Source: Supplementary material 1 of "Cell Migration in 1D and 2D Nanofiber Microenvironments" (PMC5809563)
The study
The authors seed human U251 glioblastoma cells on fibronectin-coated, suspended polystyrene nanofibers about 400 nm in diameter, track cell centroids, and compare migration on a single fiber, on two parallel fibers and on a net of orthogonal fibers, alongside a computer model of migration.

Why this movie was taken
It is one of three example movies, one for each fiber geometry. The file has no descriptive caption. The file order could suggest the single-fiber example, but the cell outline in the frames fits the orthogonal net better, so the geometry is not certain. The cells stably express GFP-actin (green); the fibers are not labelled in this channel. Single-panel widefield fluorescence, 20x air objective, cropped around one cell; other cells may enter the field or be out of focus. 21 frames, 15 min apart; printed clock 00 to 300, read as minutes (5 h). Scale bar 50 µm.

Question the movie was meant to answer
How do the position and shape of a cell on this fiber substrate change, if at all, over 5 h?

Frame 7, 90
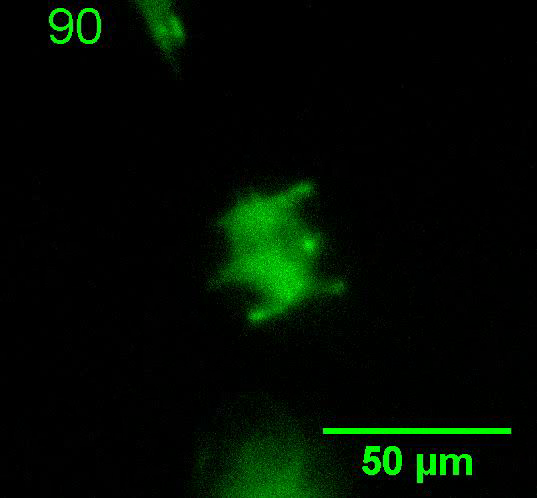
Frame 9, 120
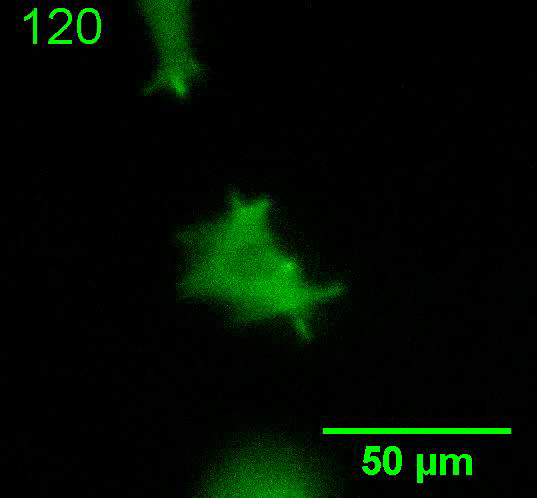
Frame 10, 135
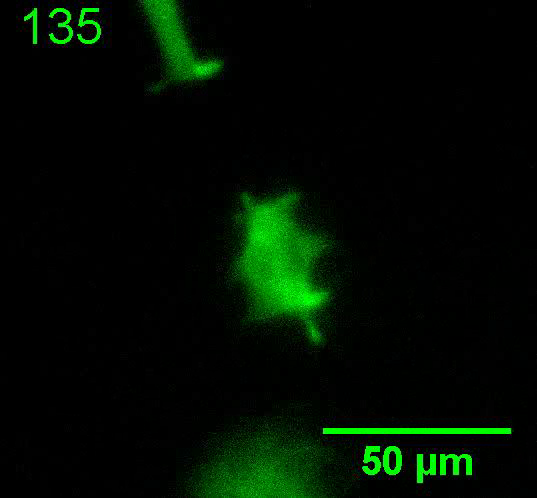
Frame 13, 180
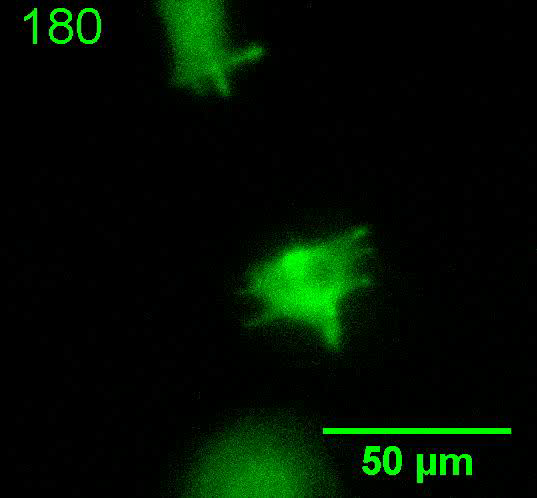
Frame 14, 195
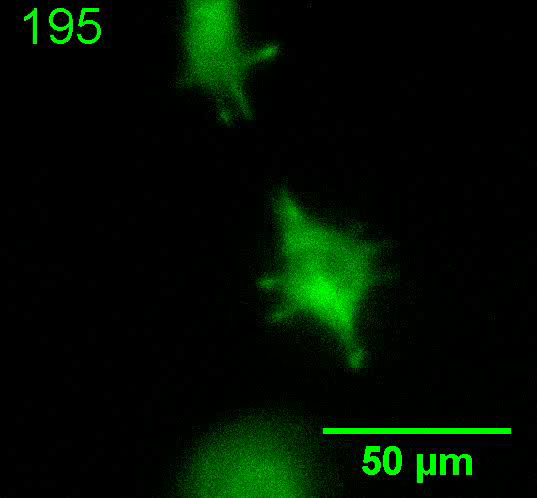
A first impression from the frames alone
Both cells' long-axis spike lines shift the same way at about the same time, as if the fibers had moved or both cells had switched fiber. Seen, as rough by-eye readings: projected along the long-axis direction, the central cell's lower spike stays near one line from 00 to 135. It then sits about 4-5 µm farther right by 150-180 and mostly stays there. The neighbour's downward spikes move the same way, by perhaps 5-10 µm, between 120 and 150. Both bodies also drift right from 120 to 195, while the blurred cell below does not, which argues against stage drift. Side-arm lines would hardly reveal a shift along their own direction, so their stability does not exclude this. Inference: the long-axis fibers may have been pulled sideways by the cells, coupling them mechanically, or both cells may have moved to the next fiber. Part of the central cell's roughly 8 µm net displacement could then be moving substrate or lane change rather than migration along a fiber. The cells decouple at 225, so any coupling is not constant.

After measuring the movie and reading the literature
Two neighbouring cells' lower spikes shift sideways together
In one movie, the lower spikes of two brain-tumour cells on a net of hair-thin fibres moved sideways in the same direction in 10 of 13 time steps, but because the fibres are invisible we cannot say whether a fibre moved or the cells changed fibres.

What cannot be done comes first: the fibres are not visible in this movie, so whether a fibre moved cannot be tested. There is one cell pair, and neither other movie offers a second.

Two U251 glioma cells sit on a fibre net, one central and one entering from above. The first reader saw both cells' long-axis spikes shift right between 120 and 180 min. I found each cell's lowest tip automatically and measured its offset across the fibre direction.

For the central cell the claim holds: 39.0 µm (SD 1.0, 9 frames) to 120 min, then 43.4 on average at 150-180. It peaks at 48-49 at 195-210 and returns to 42.6 at 225, so "mostly stays there" is too simple. For the neighbour it holds only in part: +7.8 µm from 120 to 150 but +3.4 from 105, and one prong at 105 already lies near the later line.

The two lower tips step the same way in 10 of 13 intervals, with 1 opposite and 2 ties (series). Step correlation is 0.69-0.82 across settings, and 0.65 when two frames without a neighbour spike are dropped. But the spikes that face each other, which should share a fibre most directly, give only 0.14-0.39 without seeding, and their hand-fitted lines are 3.8-5.4 µm apart in 4 of 9 frames. The central spike also follows its own body, and the neighbour's body could not be controlled because the frame cuts it.

Stage drift is unlikely: the blurred cell moves left, with unrelated steps.

I favour stepping among close fibres (50%): the neighbour holds two prongs about 5.6 µm apart at 195, on the old and new lines, and Fig. 1 shows close parallel fibres in nets. Fibre motion (30%) remains possible: the lower lines stay within 0.3 µm of each other in 4 of 11 frames while moving about 5.6 µm, though this depends on the chosen angle.

The paper says cells can deflect free spans, models the net as uniformly stiff, and plots only this cell's centroid. Pulling suspended fibres and moving onto them is known, as are mechanical links between cells through fibres. New here is only the correlated shift in this one pair. The phase-contrast channel that the authors describe would settle the cause, if kept for this field.

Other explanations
A shared fibre pulled sideways and partly recovering, about 30%. For: the two lower lines move about 5.6 µm while staying within 0.3 µm of each other at 150, 165, 180 and 195 (hand-seeded); both lower tips fall back at 225; the paper says cells can laterally deflect free spans. Against: facing spikes lie 3.8-5.4 µm apart in 4 of 9 frames and their seed-free steps do not correlate; prongs on both lines coexist; the shift is near-parallel over roughly 70 µm rather than kinked; cross fibres of a net should resist it (inference).

Coincidence of shape change and body movement, about 15%. For: one pair, 14 frames, the spike follows its own body, the neighbour is cut by the frame edge. Against: step permutation p = 0.001, and partial r = 0.75 given the central body.

Stage or crop drift, about 3%. Against: blurred cell moves left and its steps are unrelated, though it may move itself.

Signalling or contact without fibre motion, about 2%: no contact seen at 120-195; not tested.

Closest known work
Nearest opened: PMC7374753 (passages). Fibroblast side protrusions pull neighbouring suspended fibres inward and can move onto them; at least 2 µm counted as force. Same: both readings here, fibre pulling and spread to the next fibre, seen with fibres imaged. Differs: fibroblasts, aligned fibres, one cell at a time.
PMC10797481 (passages): endothelial cells displace suspended fibre mats up to 250 µm away; aligned fibres between pairs promote migration toward each other. Differs: soft dextran mats, no spike co-shift.
PMC9982589 (passages): single-cell force from nanofibre deflection. Differs: one cell.
PMC9030013 (passages): crosshatch polystyrene nets and tunnelling nanotubes; no fibre deflection in passages returned.
PMC5331102 (abstract only): model of stress between cells in fibre networks.
Left as new: only a correlated spike shift in one glioma pair on a net, cause unknown. Ten searches were not exhausted.

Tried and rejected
Fibre search in this movie's mean image: failed, background clipped and blocky. Automatic protrusion detection missed tapered spikes; used for axis angles only. Fixed-lane periodicity: no result. Fixed speck near (310, 6): possibly a hot pixel, not used for drift. Movie 3 fibres: one cell-free fibre stayed within 2 px (about 0.65 µm); two other windows jumped because too faint, so no firm control. Hand-seeded lines: several fits with scatter above 3 px, and prong choice in 4 frames; kept as secondary. Spike kinks: not usable, fits follow the tapering body. My first report overstated a shared line: the facing-spike comparison does not support it, and I lowered fibre motion from 40% to 30%.

